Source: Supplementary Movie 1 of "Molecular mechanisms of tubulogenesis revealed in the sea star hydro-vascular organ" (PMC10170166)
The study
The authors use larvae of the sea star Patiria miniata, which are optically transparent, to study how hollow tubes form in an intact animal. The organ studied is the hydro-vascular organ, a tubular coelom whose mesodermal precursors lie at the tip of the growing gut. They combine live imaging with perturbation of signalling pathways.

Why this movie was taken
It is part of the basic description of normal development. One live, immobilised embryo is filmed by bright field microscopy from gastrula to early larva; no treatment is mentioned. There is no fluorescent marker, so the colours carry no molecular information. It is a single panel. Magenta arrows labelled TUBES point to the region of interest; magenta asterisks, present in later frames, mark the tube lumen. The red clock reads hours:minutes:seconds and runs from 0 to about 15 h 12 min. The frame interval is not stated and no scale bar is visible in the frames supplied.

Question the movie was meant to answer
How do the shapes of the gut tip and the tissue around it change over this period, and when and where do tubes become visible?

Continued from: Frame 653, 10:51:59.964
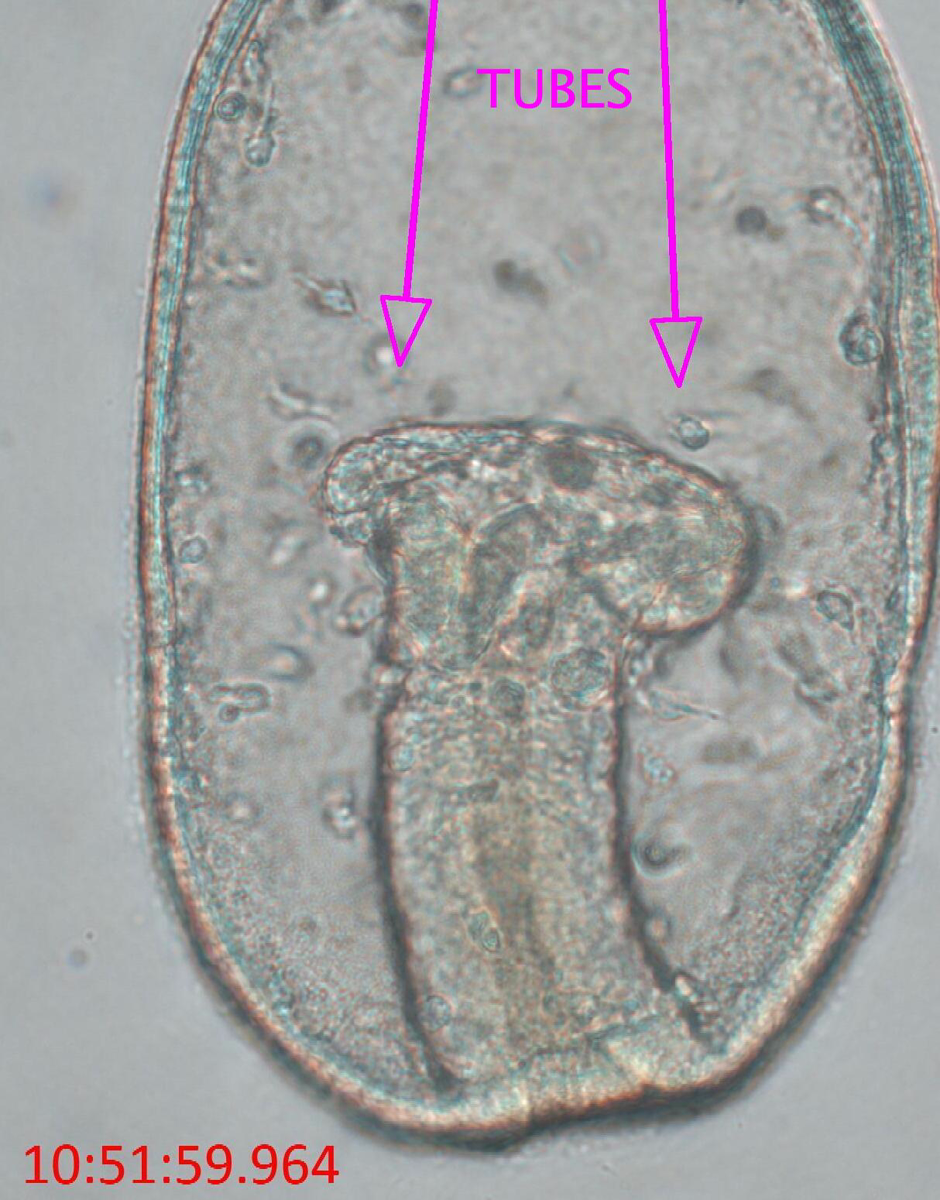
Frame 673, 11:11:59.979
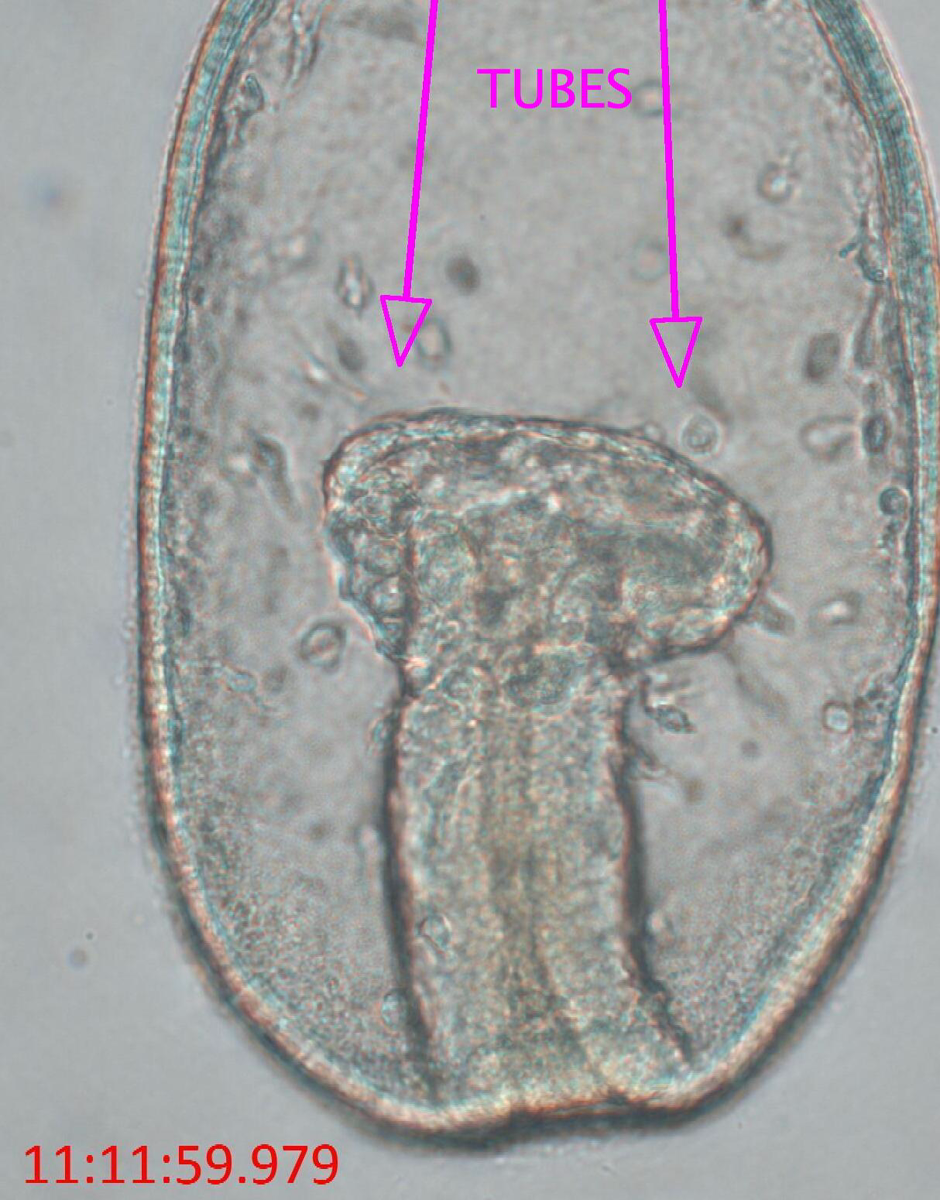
The cavity of the mesodermal bulb now appears to run without a break into the larger bud, although the bud has not lengthened. At first the oblique band over the gut and the darker interior of the bud are only loosely joined. Between about 10 h 56 min and 11 h 08 min they form one arch, bordered by thick wall at the tip and underside. As the mesenchyme pattern stays nearly constant for most of this time, this may be lumen widening or aligning, though a slow tilt or focus drift could also clear it.

By the end the embryo has probably rolled again: mesenchyme cells change position throughout the blastocoel, while span differs by only about 2%. The larger bud looks pointed again and the smaller one regains a cell-lined flank, so both features depend on viewing angle.

Before the roll, spindle-shaped mesenchyme cells below the larger bud lengthen and shorten within minutes without moving its underside, giving no sign that they pull on it.

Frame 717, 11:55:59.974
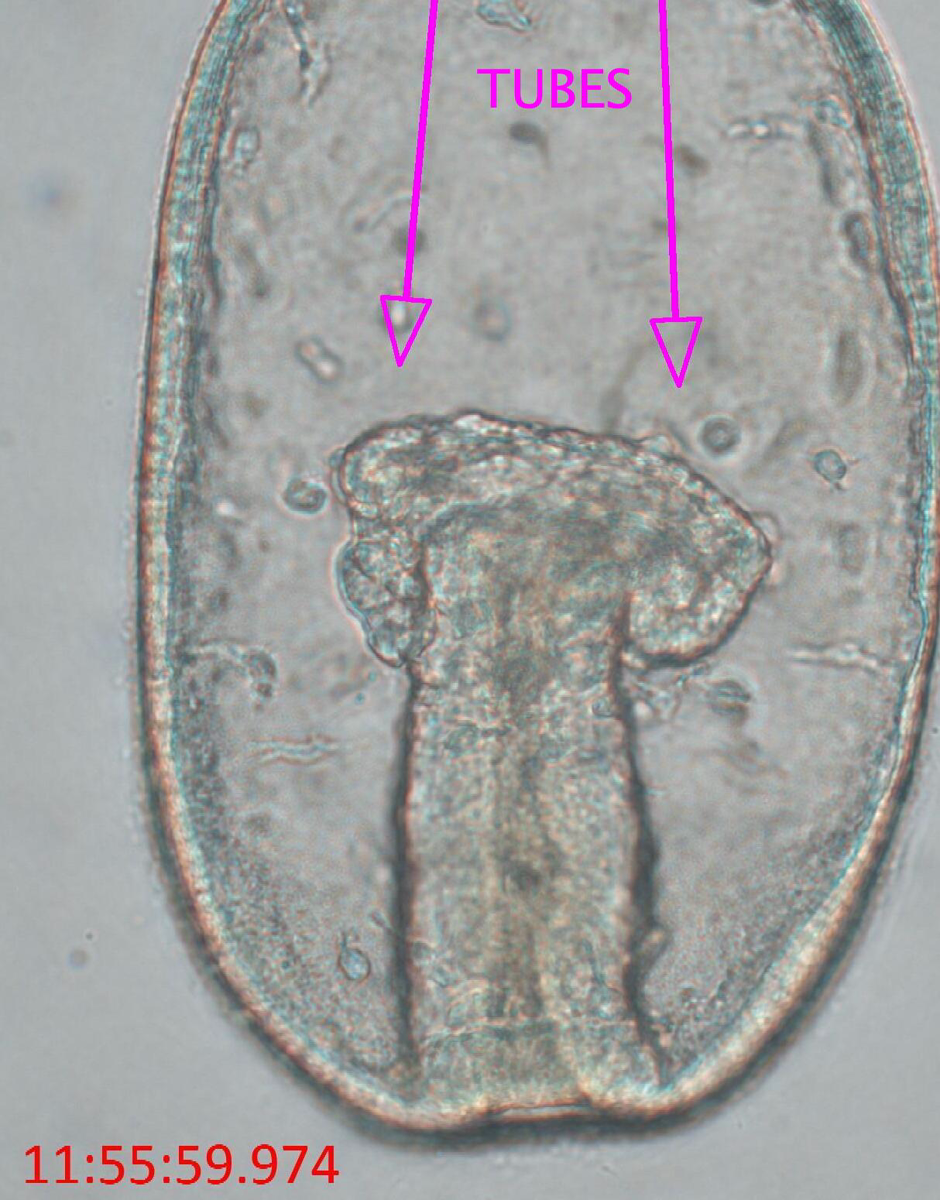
The mesodermal bulb is separating more clearly from the gut and now looks like a cap draped over it. Its span falls about 3%, while the larger bud's lower edge creeps about 2% of the bulb's width farther along the gut and the neck narrows by about 5%. The last roll finishes in the first two minutes; afterward the mesenchyme pattern changes only gradually, and a round cell above the larger bud stays in place from about 11 h 34 min. By the end, a dark arch crosses the gut's rounded upper end, and the stalk's margin beside the larger bud continues upward as a crease, leaving that bud as a thick-walled overhang. As the view is steady, this boundary probably deepens by epithelial folding, though a slow tilt is possible because the stalk base also looks different.

Under the smaller bud, the flank is a cluster of rounded cells from the end of the roll, set off from the upper lobe by a cleft that is distinct by about 11 h 34 min. It may be folding pouch wall or attached mesenchyme; it was also seen from this side near 10 h 40 min, so it is a lasting structure that rolls hide, and I was too quick to attribute it to viewing angle alone.

A mesenchyme cell stretches toward the upper lobe around 11 h 40–48 min, then a round cell lies apart there. The cleft precedes this apparent contact and remains afterwards, so pulling by that cell probably did not create it.

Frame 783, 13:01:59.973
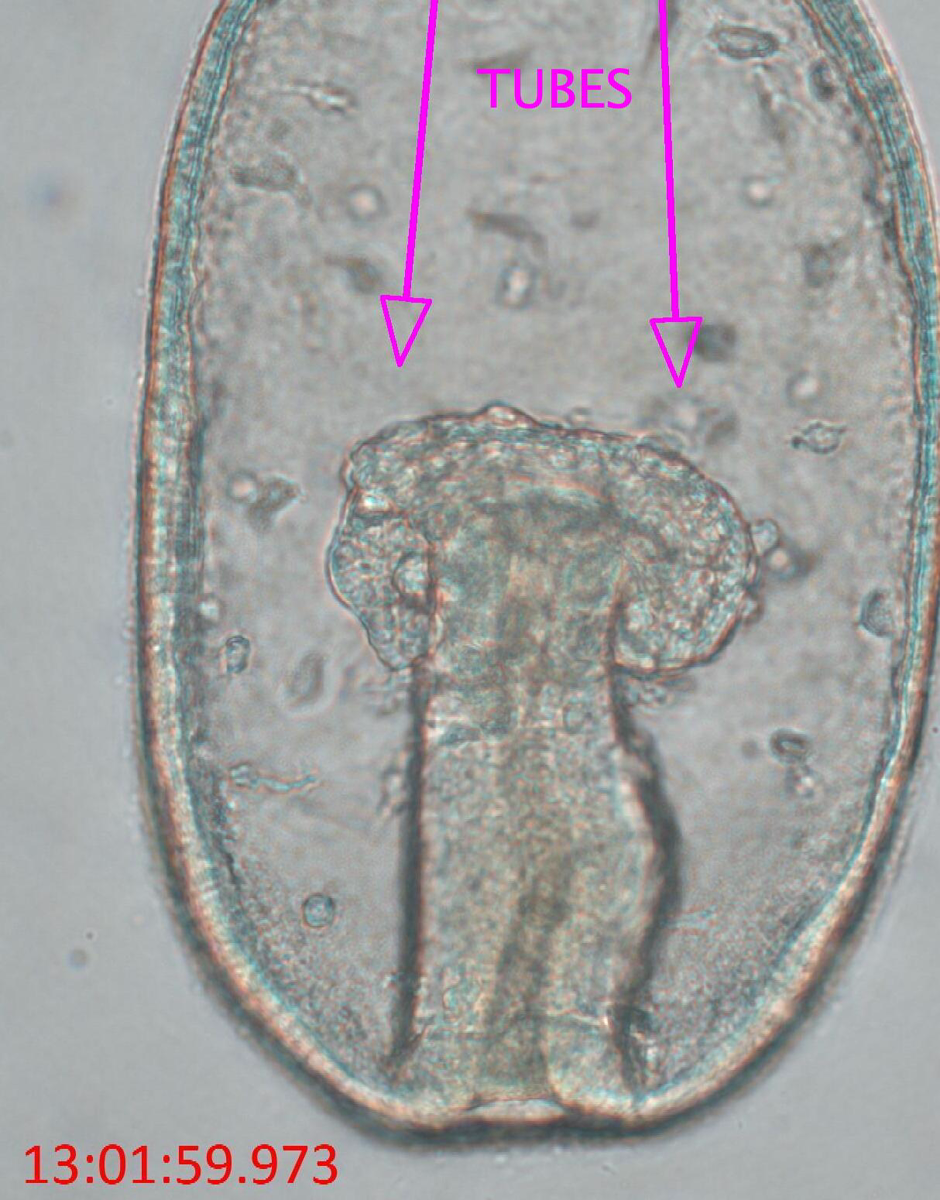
The mesodermal bulb is becoming more evenly two-sided, with a rounded pouch hanging beside the gut on each flank, although its span changes by only about 2%. The cleft between upper lobe and cell cluster on the smaller side mostly fills by about 12 h 52 min, leaving one nearly continuous outline. This favours folding pouch wall over loosely attached mesenchyme. A bright, round structure near the stalk could be lumen, a cell or a fold.

The larger bud loses its point between about 12 h 16 and 12 h 40 min. Round cells sit at its edge from about 12 h 14 min onward without drawing it out, so the rounding probably reflects epithelial rearrangement. The lower edges of both pouches creep slightly farther along the gut. The larger bud's dark interior becomes less clear as cell outlines fill it, possibly from focus drift.

The neck narrows by about 4%. Below it, one stalk wall continues a gradual outward bow that began near 11 h 30 min, while the opposite wall leans the same way by less, so the stalk is both widening and bending. This may be early gut regionalisation. Several mesenchyme cells beside the stalk keep their positions, arguing against a large roll, but not a slight tilt.

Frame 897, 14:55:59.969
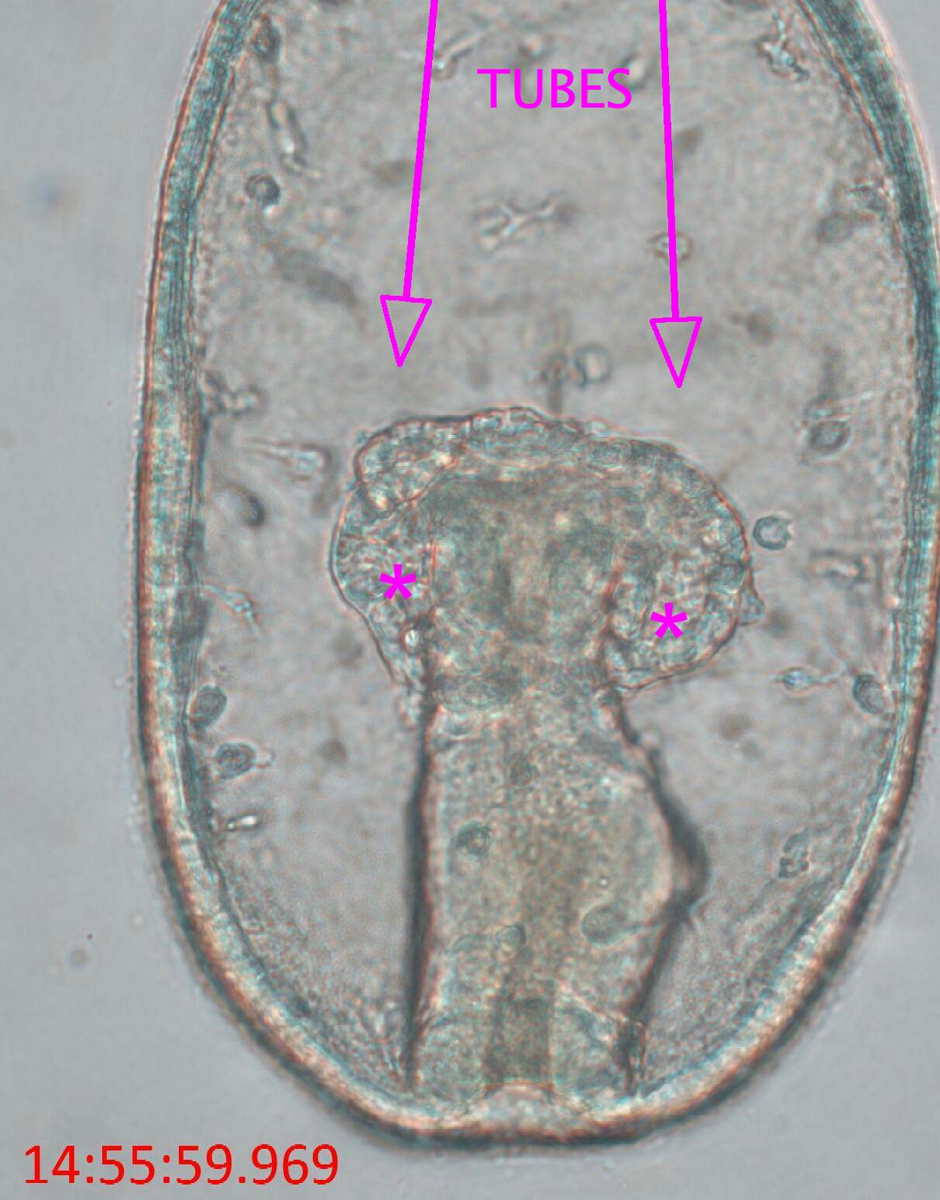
The two pouches of the mesodermal bulb are now at the stage the authors mark as tubes: their lumen marks appear on both sides by about 13 h 14 min. Overall span stays within about 3%, so tube formation here looks like shaping of an existing cavity and wall, with what little growth there is directed along the gut. In the larger pouch, a paler interior lies within a curved, cellular wall, and its lower edge creeps down until about 13 h 50 min, then holds. In the smaller, the lumen mark covers the bright round structure I could not identify, favouring lumen without proving it. This pouch tapers along the gut, and its tail reaches lower late on, perhaps extending as cells rearrange, though attached cells could add to it. Between the pouches the neck narrows by about a tenth, so they are increasingly set off from the gut they flank.

A mesenchyme cell touches the gut near that tail by 14 h 18 min, stretches toward the ectoderm by 14 h 36 min, then is gone. Its sideways orientation makes it an unlikely cause of lengthening along the gut.

Below the neck, one gut wall bulges steadily further, widening the stalk by about 10%. This supports early regionalisation, probably future stomach, though slight tilt could contribute.

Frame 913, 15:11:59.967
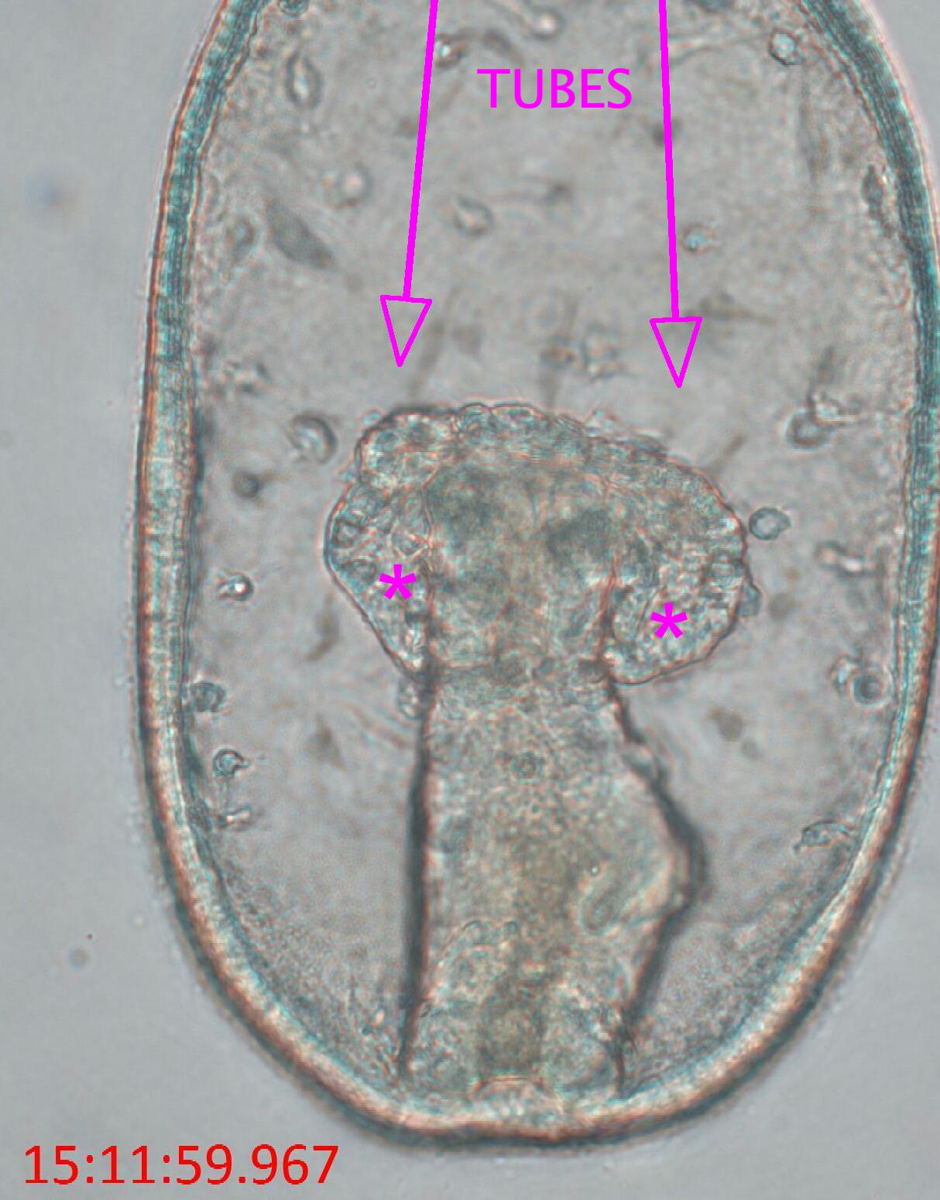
The two pouches of the mesodermal bulb end the movie as short, thick-walled tubes flanking the gut, with no measurable outgrowth in these last 16 minutes: span stays within about 1%. The smaller pouch gains a straighter, cleaner lower edge and more distinct cell outlines, mostly in the final minutes. Its wall may be smoothing, but the bright round structure fades and the gut's internal shading shifts at the same time, so a small tilt or focus change is likely to contribute. A small rounded body now sits just below the pouch edge, so some of the tail I read as extending may have been an attached cell.

Mesenchyme cells remain quick. The forked cell beside the smaller pouch withdraws its processes by about 15 h 04 min and ends rounded, and another near the ectoderm shortens too. A round cell stays beside the larger pouch. Neither pouch shifts with them, so they show no sign of pulling. The gut's side bulge persists.

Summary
The hydro-vascular organ forms by remodelling the mesodermal sac at the gut tip. At 0 h this sac is broad, thin-walled and smoothly continuous with the gut stalk, with fine processes from neighbouring mesenchyme cells and probably from its own epithelium. It narrows by about a tenth by 1 h 38 min as most processes disappear, then changes little in size until about 6 h. By about 7 h 30 min a rounded floor separates its cavity from the gut, and by 9 h two blunt buds overhang a narrower neck. Small turns of the embryo from about 3 h 55 min, and larger rolls from 7 h 54 min to 11 h 14 min, mimic growth and retraction; compared in the same view, the bulb does not widen between 7 h 58 min and 8 h 58 min. Instead the larger bud extends backward along the gut: from 9 h to about 14 h its lower edge advances by roughly 15% of the bulb's width, most of it while the view is steady. From about 11 h 15 min the buds look like a cap draped over the gut, and by 13 h 14 min the authors mark both lumens. Span ends about 15% below its start while the neck is roughly a third narrower, so the pouches probably arise by epithelial bending, cell rearrangement and backward extension rather than sideways growth. The authors' cell-tracking movies agree in direction: tube cells move backward along the gut. Mesenchyme cells move throughout without steadily pulling the pouches.

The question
The movie partly answers it. The gut tip changes from a flared sac (0 h), through a sac with a distinct floor (7 h 34 min) and overhanging buds (9 h), to two rounded pouches flanking the gut (15 h 12 min). The surrounding ectoderm stays a closed wall, while mesenchyme cells continually rearrange. Tubes emerge at both lateral shoulders of the tip. Buds are recognisable by about 9 h, a cavity seems to run into the larger one by about 11 h 08 min, and paired tubes are clear by 13–15 h. Exact onset is uncertain because rolls change the view, lumen is inferred from refraction, and the smaller pouch's lumen rests largely on the authors' asterisk.

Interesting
First, early retraction of the sac accompanies loss of fine processes around it. Mesenchyme cells or the sac's own filopodia may hold the epithelium stretched before tube formation. Confidence is low, since wall relaxation or tilt could explain it. Labelling actin would show which cells own the processes, and laser-cutting them and measuring recoil would test the tension.

Second, the two pouches differ: one is rounded and overhanging, the other narrower and tapered along the gut. This could be early left–right asymmetry or delayed folding. In this species the left and right pouches already express different genes at the late gastrula stage (PMC10396339), so asymmetry is plausible. I am fairly sure of the different outlines, but unsure of the cause because the embryo rolls and its left and right are not identified. Three-dimensional imaging of membrane-labelled embryos, repeated across many animals and after Nodal inhibition, would test it.

Third, one gut wall bulges below the neck from about 11 h 30 min onward, while the opposite wall stays straight and shifts slightly the same way; the stalk widens there by roughly 15%. It may mark the future stomach and coordinated gut–tube shaping. I am moderately confident in a real shape change, less so in its fate. Lineage tracing and endoderm regional markers would test that, and blocking tube formation would show whether the bulge is independent.

